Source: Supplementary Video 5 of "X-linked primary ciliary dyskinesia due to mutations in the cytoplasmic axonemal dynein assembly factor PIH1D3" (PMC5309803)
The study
The authors look for gene variants in people with PCD, an inherited disorder of motile cilia, and examine the cilia of carriers by electron microscopy, immunofluorescence and high-speed video; they also use zebrafish pih1d3 mutants.

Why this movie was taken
It is part of the cilia motility tests. It shows human respiratory ciliated epithelium from the affected male PCD12 II:1, who carries the PIH1D3 variant c.127G>T (p.Glu43*), filmed by high-speed video microscopy from above (top view). A side view of the same individual and side and top views of healthy controls are separate videos. Single greyscale panel of transmitted light, without fluorescent markers; 250 frames, 320 by 240 pixels. The nasal brush origin is likely but not stated for this video. Frame rate, real duration and scale are not given, and no readable clock or scale bar is seen in the supplied frames.

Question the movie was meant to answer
Do the cilia of this individual move, and if so, how, and is it alike across the field?

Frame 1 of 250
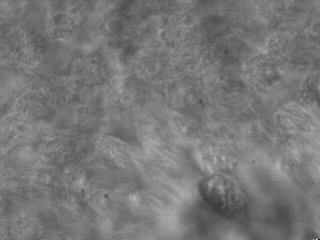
This is the surface of a human airway epithelium seen from above, where multiciliated cells carry dense tufts of motile cilia among secretory cells. In healthy airways, each cilium bends because outer and inner dynein arms, fuelled by ATP, slide neighbouring microtubule doublets of its axoneme; cilia beat in a shared direction, in travelling waves that carry mucus. The dynein arms are pre-assembled in the cytoplasm before entering the cilium, and work on PIH1D3 places it among the factors that help them fold and assemble. The p.Glu43* variant puts a stop codon very early in this X-linked gene, so this male has no second copy to compensate. The movie tests whether his cilia can still generate bending.

The cells have clearly built cilia: finely stippled patches probably represent tufts seen nearly end-on, while parallel streaks near the centre look like cilia lying over sideways. That fits a defect in the motor rather than in cilium formation. Smoother areas between tufts may be non-ciliated cells or surface out of focus, and the dark, granular rounded body is probably a loosened cell. A single frame cannot tell a stalled cilium from one caught mid-stroke, so motility remains open.

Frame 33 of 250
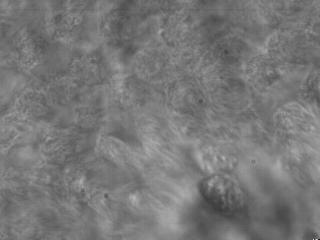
Across this interval the epithelium is split: some tufts hold still while others shift a little, so its cilia are not all stalled. The curved cilia of the streaked tuft at the far side of the field and the bright tips beside the loosened cell keep the same lie. No wide sweep and recovery appears, and no wave crosses from cell to cell.

On the side away from the loosened cell, the cilia do move. The streaks of one tuft there, which I will call the quick tuft, slide together one way, turn near frame 11 and turn back near frame 26, by roughly a fifth of their spacing. The margin of the bundle near the centre passes from stippled to a clear bright edge near frame 22. Nested arcs between this bundle and the streaked tuft also shift and turn near frame 29. Neighbouring streaks moving together while the streaked tuft stays put are hard to explain by focus or compression. This is probably weak bending by residual dynein activity, though passive sway cannot yet be excluded. Widespread loss of full strokes would fit failed dynein-arm assembly without PIH1D3.

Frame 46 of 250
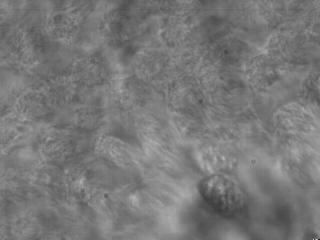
The weak movement turns out to be rhythmic. The quick tuft turns again near frame 40, about 28 frames after its first turn in that direction, so its cilia swing to and fro rather than settle. The bright margin of the central bundle breaks into stippling by about frame 46 as its cilia come back, and the nested arcs swing towards their opposite extreme, reached just after the interval. The streaked tuft and the tips beside the loosened cell stay put.

A repeating swing confined to certain tufts points to axonemes in which some dyneins still work, since focus drift would change the whole field together. The swing is shallow, with no distinct fast power stroke and slower recovery that I can make out. In other PCD samples, static cilia are often mixed with uncoordinated twitching ones (PMC3934921). Passive rocking by an unseen beating neighbour remains possible, but I see no such neighbour. Nothing here suggests a coordinated wave or useful clearance.

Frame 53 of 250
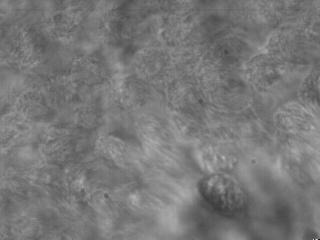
The cilia of the quick tuft now swing back and reach their next turn at the end of this stretch, near frame 54, so their rhythm holds. The central bundle starts to turn its cilia the other way, and its stippled margin softens as it does so; the nested arcs have just turned. These are slow changes for so few frames, each a fraction of one swing, which is why consecutive frames look almost alike.

The streaked tuft and the tips beside the loosened cell give the contrast: their cilia hold the same lie from frame to frame, with no stroke or recovery. The epithelium therefore contains both static cilia and weakly moving ones. Cilia that are present but mostly hold their posture fit axonemes lacking most of their working dynein arms, though the movie cannot show the arms themselves.

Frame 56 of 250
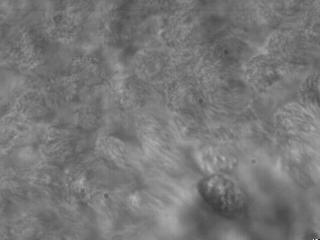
Almost nothing moves in these four frames, because they are too few to cover a swing. The quick tuft is at its turning point near frame 54, where its cilia pause before reversing, and the central bundle and nested arcs advance only slightly. The streaked tuft and the tuft touching the loosened cell keep their lie, as they have since the start. This stretch therefore says little about whether cilia can bend.

The tufts lie at different angles to one another. In other multiciliated tissues, flow from beating helps align cilia, so weak and uncoordinated movement could leave their alignment poor, but passive tilting or brushing could produce the same picture.

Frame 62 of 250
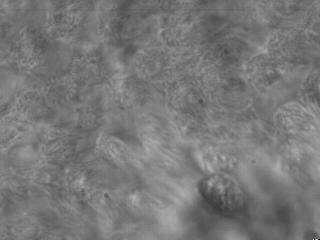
The quick tuft has reversed and its cilia are swinging back across these seven frames, while the nested arcs slide together towards their next turn. The central bundle's margin brightens again towards its clear-edged state. The streaked tuft and the tips beside the loosened cell remain static.

The form of the movement is informative. In other PCD work, beat patterns include static cilia mixed with twitching ones, stiff strokes without a full sweep, and rotation (PMC3934921). Here the streaks go to and fro along one line, and I see no rotation, which argues against the circling pattern linked to central-pair or radial-spoke defects. A shallow, local swing beside static tufts fits severe loss of dynein arms with a little activity left. Cells wholly depleted of ATP should not swing rhythmically, so lack of fuel is a poor explanation for the moving tufts, though damage during sampling could still have stopped others.

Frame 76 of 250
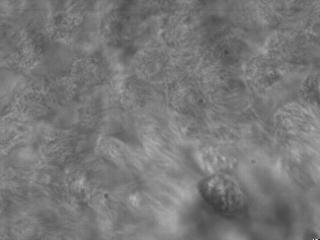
The weakly moving tufts each complete a turn here: the quick tuft near frame 68, the nested arcs near frame 66, and the central bundle, whose clear margin peaks near frame 64 and then loses definition. The streaked tuft stays still throughout, so static and moving cilia lie within the same small sheet.

The loosened cell adds a mechanical test. In healthy brushings, beating cilia often make a poorly anchored cell rock widely or spin. This cell does neither, yet its granules and outline shift together by a very small amount, roughly a fortieth of its width, after turning near frame 61. Something therefore pushes on it weakly, probably nearby cilia with residual movement or the fluid they stir, although the bright tips along its edge hold their arrangement. That fits cilia producing little force, unless the cell is firmly held.

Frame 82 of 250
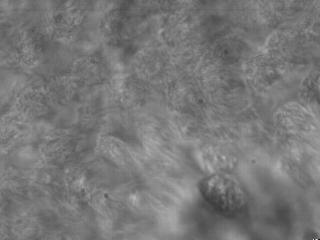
The quick tuft's cilia reach the far end of their swing near frame 82, the nested arcs continue in one direction, and the central bundle's margin grows more stippled. The streaked tuft and the tips beside the loosened cell keep their lie.

A vigorously beating tuft pushes fluid and neighbouring cilia, so even paralysed cilia beside it would be expected to sway strongly. Here the slanted bundles sway at most faintly, and the static tufts barely stir although other tufts in the sheet are moving. The residual movement is thus too weak, or too damped by mucus, to drag neighbours along. A defect shared by all multiciliated cells is expected for an inherited loss of PIH1D3 in a male, but its severity seems to vary from tuft to tuft. The blurred areas around the loosened cell cannot be scored.

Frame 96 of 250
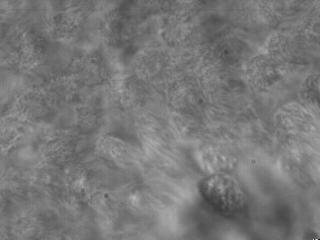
Several tufts swing through this interval, each to its own beat. The quick tuft goes from one extreme to the other between about frames 82 and 97, completing its third full cycle of about 28 frames. The nested arcs turn near frame 85, some 37 frames after their last turn that way, and the central bundle is fully stippled near frame 92, about 46 frames after frame 46. A tuft beside the streaked one also turns near frame 90, while the streaked tuft itself holds still.

Different rhythms in tufts close together are strong evidence that separate cells drive their own cilia: one passing current, stage vibration or focus change would impose one rhythm on all. In healthy airways, fluid coupling pulls neighbouring cilia into a common wave. Here the swings are probably too weak to couple that way, so no wave forms. The small dark specks stay fixed because they are dirt on the optics, and so say nothing about flow.

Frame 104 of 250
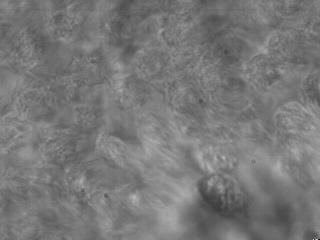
The nested arcs between the central bundle and the streaked tuft are cilia lying curved around a cell or gap, and they are moving. They slide together and turn near frame 103, with a swing about twice as wide as the quick tuft's. The quick tuft turns near frame 97 and starts back. The central bundle regains a sharp margin by frames 103 and 104, as it did earlier in its cycle, so this edge marks one phase of the swing.

A curved cilium can be passive, bent by crowding or mucus, or locked in rigor by dyneins without ATP. Rhythmic sliding of the arcs argues against rigor there, and suggests that these cilia have fuel and at least a few working dyneins. The streaked tuft is different: its cilia keep a fixed curve, so for that tuft absent motors, unfuelled motors and mechanical jamming all remain possible.

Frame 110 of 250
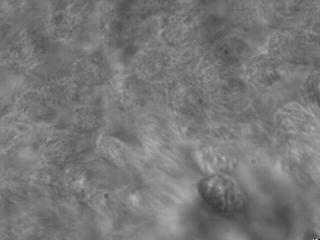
These seven frames catch the moving tufts near turning points. The quick tuft nears its next turn, due just after frame 110, the nested arcs have just turned and start back, and the central bundle's margin is close to its clearest. A tuft at the border of the view beyond the bundle, farther out than the quick tuft, reaches one end of a wider swing near frame 107.

The tuft touching the loosened cell gives the contrasting case. Its bright points are probably the ends of cilia or small clumps of tips, and the tip normally travels farthest during a stroke, so even weak bending should show there. Instead the points keep their spacing, while the cell beside them shifts by only a sliver of its width. Some cilia in this epithelium are thus static even at their tips, while others still swing. That mixture fits severe but incomplete loss of dynein function without PIH1D3.

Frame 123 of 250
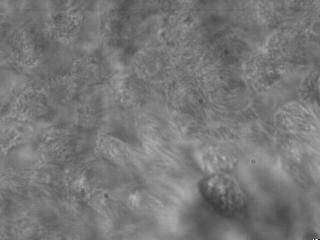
The residual movement is plain in this interval. The quick tuft swings almost fully from its turn near frame 112 towards the opposite one, the nested arcs travel back and turn near frame 121, and the central bundle's clear margin fades after frame 111. At the border of the view beyond the bundle, cilia sweep across a tuft more widely than anywhere else, from about frame 107 to about 125. The streaked tuft and the tips beside the loosened cell keep their lie.

The mixture of moving and static tufts needs care with the genetics. With an X-linked gene, a female carrier could have a mosaic of normal and affected cells through X inactivation, but this male's cells should all lack normal PIH1D3. His patchiness therefore cannot come from X inactivation. It more likely reflects how many dyneins happen to be assembled in each cell, crowding and mucus, or damage during sampling. None of the moving tufts makes a normal full stroke.

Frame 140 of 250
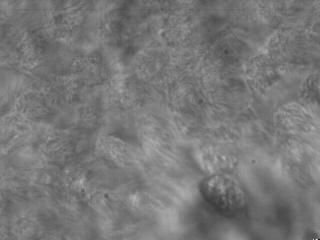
The moving tufts keep their separate rhythms. The quick tuft turns near frame 125 and again near frame 138; the nested arcs leave their turn near 121 and reach the opposite one near 141; the central bundle loses its clear rounded margin and is fully stippled near frame 134, about 42 frames after its last stippled phase. The tuft beside the streaked one turns near frame 135. The arcs are thus displaced, rather than merely faded, and the bundle's lost margin is a phase of its swing. The streaked tuft and the tips beside the loosened cell stay still.

That cilia are present yet barely move makes sense mechanistically. In other work, cilia are built by intraflagellar transport, powered by kinesin-2 and a separate dynein, dynein-2. Losing PIH1D3 probably spares most of that machinery while leaving the axonemal dyneins poorly assembled, so cells can grow cilia that hardly bend.

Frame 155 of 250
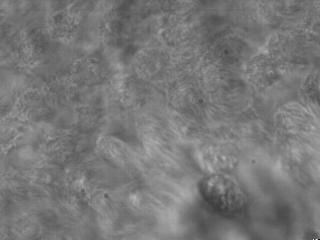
The nested arcs swing back from their turn near frame 141, and the central bundle's rounded margin returns, clearest near frame 152, about 41 frames after its last clear phase. The quick tuft goes from its turn near 138 to the next near 153. Cilia that leave and recover the same lie on a steady rhythm are being driven. The streaked tuft and the tips beside the loosened cell remain static. The loosened cell makes one of its larger shifts, still only about a fortieth of its width, so whatever pushes on it is weak.

Such shallow, uncoordinated swings probably move little fluid. In PCD generally, mucus then lingers and coughing must take over much of its clearance; in rats lacking PIH1D3, mucus builds up in the nasal cavity (PMC10601634). Severe loss of dynein arms would explain this weakness, although the movie cannot show the arms.

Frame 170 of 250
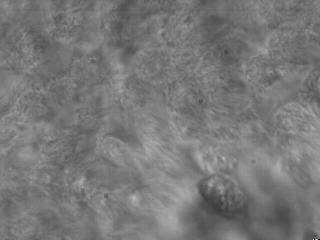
The weak rhythm continues in the same tufts. The quick tuft swings from near frame 153 to its next turn near 168, the nested arcs turn near 159 and start back, and the central bundle's margin softens as its cilia leave the clear-edged phase. The widely sweeping tuft at the border of the view is crossing back too. The streaked tuft and the tips beside the loosened cell keep their lie, and no wave joins the moving tufts.

In other work, PIH1D3 acts with heat-shock chaperones in assembling dynein complexes, and related PIH-domain proteins have partly overlapping roles (PMC7608865). Loss of human PIH1D3 removes outer arms and only some kinds of inner arm, listed there as f and g. If that holds here, the inner-arm dyneins that remain could power these shallow swings without restoring a proper stroke. This is a guess from other work, because the movie cannot show which dyneins are present.

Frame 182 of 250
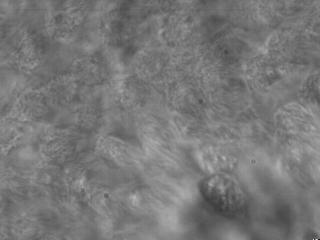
The quick tuft makes another half swing, from near frame 168 to near 181. The central bundle is fully stippled near frame 176, and the nested arcs and the tuft beside the streaked one both turn near frame 179. Their coincidence here is chance, since their rhythms differ. The streaked tuft and the tips beside the loosened cell are static.

Passive physics cannot easily explain the movement. A cilium is a stiff bundle of microtubules, so thermal agitation should make its tip jitter slightly and irregularly. It should not make a whole tuft swing with the same period cycle after cycle. The moving tufts need an energy source, most simply their own remaining dyneins fuelled by ATP. The static tufts do look as rigid as unpowered axonemes should, but dyneins present without ATP would look equally still there.

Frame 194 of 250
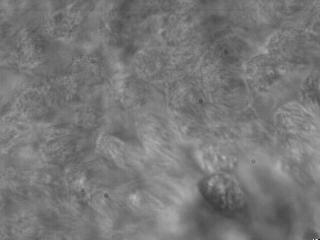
The central bundle's margin grows clear again as its cilia return to that end of their swing, and the nested arcs move towards their next turn, crisp as they pass. The quick tuft swings back and is almost at its turn by frame 194. The streaked tuft and the tips beside the loosened cell hold the same lie, so the static tufts have not restarted at any point so far, while the moving ones have not paused.

This steadiness suggests that the two states are built into the cells rather than moments of rest, although the real duration is unknown. In healthy airway cells, calcium and cyclic AMP signals can speed up the beat, but they act on a motor system already built into the axoneme. If loss of PIH1D3 has left few arms in place, such signals would probably have little to act on. Whether they would quicken these shallow swings cannot be told here.

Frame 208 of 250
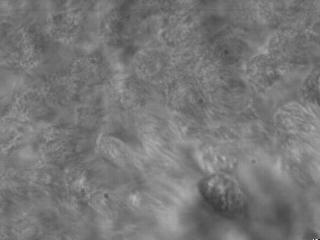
The quick tuft turns near frame 196 and swings across to its next turn near 209. The central bundle's margin is clearest near frame 198 and then fades, and the nested arcs turn near the same frame and slide back, so their softer look by frame 208 goes with a real shift of the cilia. Between the bundle and the far edge of the epithelium, one rounded tuft shows a ring-like outline from about frame 203 but does not move measurably, so I read that as image texture. The streaked tuft and the bright tips stay static.

In other work, axonemes stripped of membrane beat again when given ATP if their dyneins are intact. Applied here, the moving tufts should probably still manage no more than a shallow swing, because motors are scarce rather than unfuelled. The static tufts would show whether any unfuelled motors were hiding there.

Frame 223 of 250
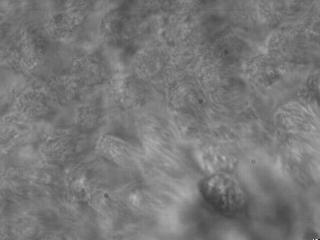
The central bundle goes through its swing: its bright, hooked margin gives way to a flatter, stippled edge, complete near frame 221, about 45 frames after the last such phase. The quick tuft swings from near 209 to its next turn near 222, and the nested arcs turn near 218. The streaked tuft and the tips beside the loosened cell keep their lie, and no wave appears. The ring-like outline of the rounded tuft fades without movement.

The bundle's change has returned often enough to count as repeated movement of its cilia. It is shallow, though, and its timing against the quick tuft keeps slipping, so the two share no common beat. In other work, dynein subunits that fail to assemble are often unstable and do not reach the axoneme. That could happen here without PIH1D3, leaving few motors, but protein staining or electron microscopy would be needed to show it.

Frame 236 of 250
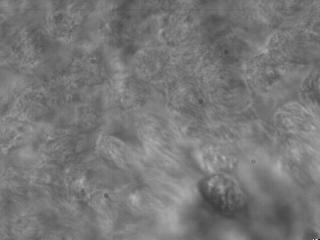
The central bundle's rounded margin returns from about frame 229, as expected from its rhythm. The quick tuft swings from near 222 to near 236, and the nested arcs sharpen as they slide towards their next turn. These are the same cilia passing through the same positions again, so the repeated loss and return of these outlines reflects movement of the tufts. The ring-like outline is the exception, since that tuft does not shift measurably. The streaked tuft and the tips beside the loosened cell stay static.

The movement concerns airway cilia, but sperm tails also need axonemal dyneins. In other work, men with loss of PIH1D3 had immotile sperm, and their airway cilia were also scored as immotile (PMC7909641). In zebrafish lacking the same gene, most sperm were immotile but a few still moved with badly disturbed waveforms (PMC6008050). A little leftover movement therefore has a parallel.

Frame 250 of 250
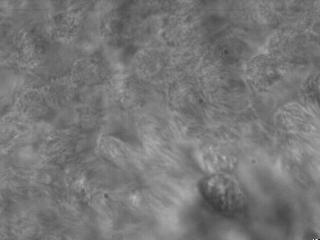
The weak, local movement lasts to the final frame. The quick tuft turns near frame 236, having kept a cycle of about 28 frames since the start. The nested arcs turn near frame 238, on a cycle of about 38 frames, and the widely sweeping tuft at the border of the view swings again near frame 243. The central bundle is back in its clear-edged phase, on a cycle of about 44 frames. The streaked tuft and the tips beside the loosened cell have kept their lie throughout. Clearer rounded outlines elsewhere beyond the bundle, including a short beaded row that may be cilia seen end-on, are partly such movement and partly image texture.

So this individual's cilia are neither normal nor wholly immotile: static tufts sit among tufts that swing shallowly, each at its own pace, without a wave. Severe but incomplete loss of dynein arms without PIH1D3 is the most economical explanation. Blurred areas cannot be scored, and electron microscopy or dynein staining would test the cause.

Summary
Airway multiciliated cells normally clear mucus because axonemal dyneins, fuelled by ATP, slide microtubule doublets and bend each cilium. PIH1D3 is known from other work to help assemble those dyneins before they enter the cilium. This epithelium has built abundant cilia, but they are static or move only weakly. The streaked tuft and the bright tips beside the loosened cell keep their lie from frame 1 to frame 250. Elsewhere, tufts swing to and fro by a small amount on their own steady rhythms: the quick tuft beyond the central bundle about every 28 frames, the nested arcs about every 38, the central bundle about every 44. The bundle's clear margin (near frames 22, 64, 111, 152 and 198) and its stippled phase (near 46, 92, 134, 176 and 221) are two ends of its swing. No normal full stroke, rotation or travelling wave is seen. Different rhythms in tufts close together point to weak dynein activity in separate cells. This fits severe but incomplete loss of working dynein arms, although the arms are not visible. Real times are unknown.

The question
Yes, some cilia of this individual move, but only weakly, and not alike across the field. Static tufts sit among tufts that swing shallowly and without coordination. Measured the same way, rhythmic movement is clear over about a quarter of this field but about nine tenths of the healthy top view, where cilia sweep widely about every 50 frames. Short consecutive runs such as 53–56 cover too little of a swing to show it; following the quick tuft through frames 11, 26 and 40, or the arcs through 85, 103 and 121, does. In other work, many PCD samples mix static and uncoordinated twitching cilia (PMC3934921), while two other males without PIH1D3 were scored as immotile (PMC7909641). Blurred areas cannot be scored, and the movie does not show the cause.

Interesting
1. Neighbouring moving tufts keep different rhythms, near 28, 38 and 44 frames. That is fairly certain. They may be too weak to entrain each other through the fluid, or mucus may separate them. Tracer beads, and thinning the mucus, would test this.

2. Some dyneins probably still work. Loss of human PIH1D3 is listed as removing outer arms and inner arms f and g (PMC7608865), so other inner arms could drive the swings. The movement is fairly certain; the motor is a guess. Staining for individual dynein heavy chains in the same cells would test it, and regrowing the cells in culture would show whether the movement persists, since in other PCD samples twitching cilia became static (PMC3934921).

3. Cilia in the streaked tuft hold a fixed curve while tufts nearby move. They may lack motors, lack ATP or be jammed by crowding or mucus. Adding ATP to demembranated cilia, alongside dynein staining, would separate these.

4. The rounded granular cell shifts as one body by only about a fortieth of its width, roughly every 50 frames. Weak ciliary push is likely but unproven, and the cell could be a shed epithelial cell or an immune cell. Cell-type stains and beads to measure flow around it would help.

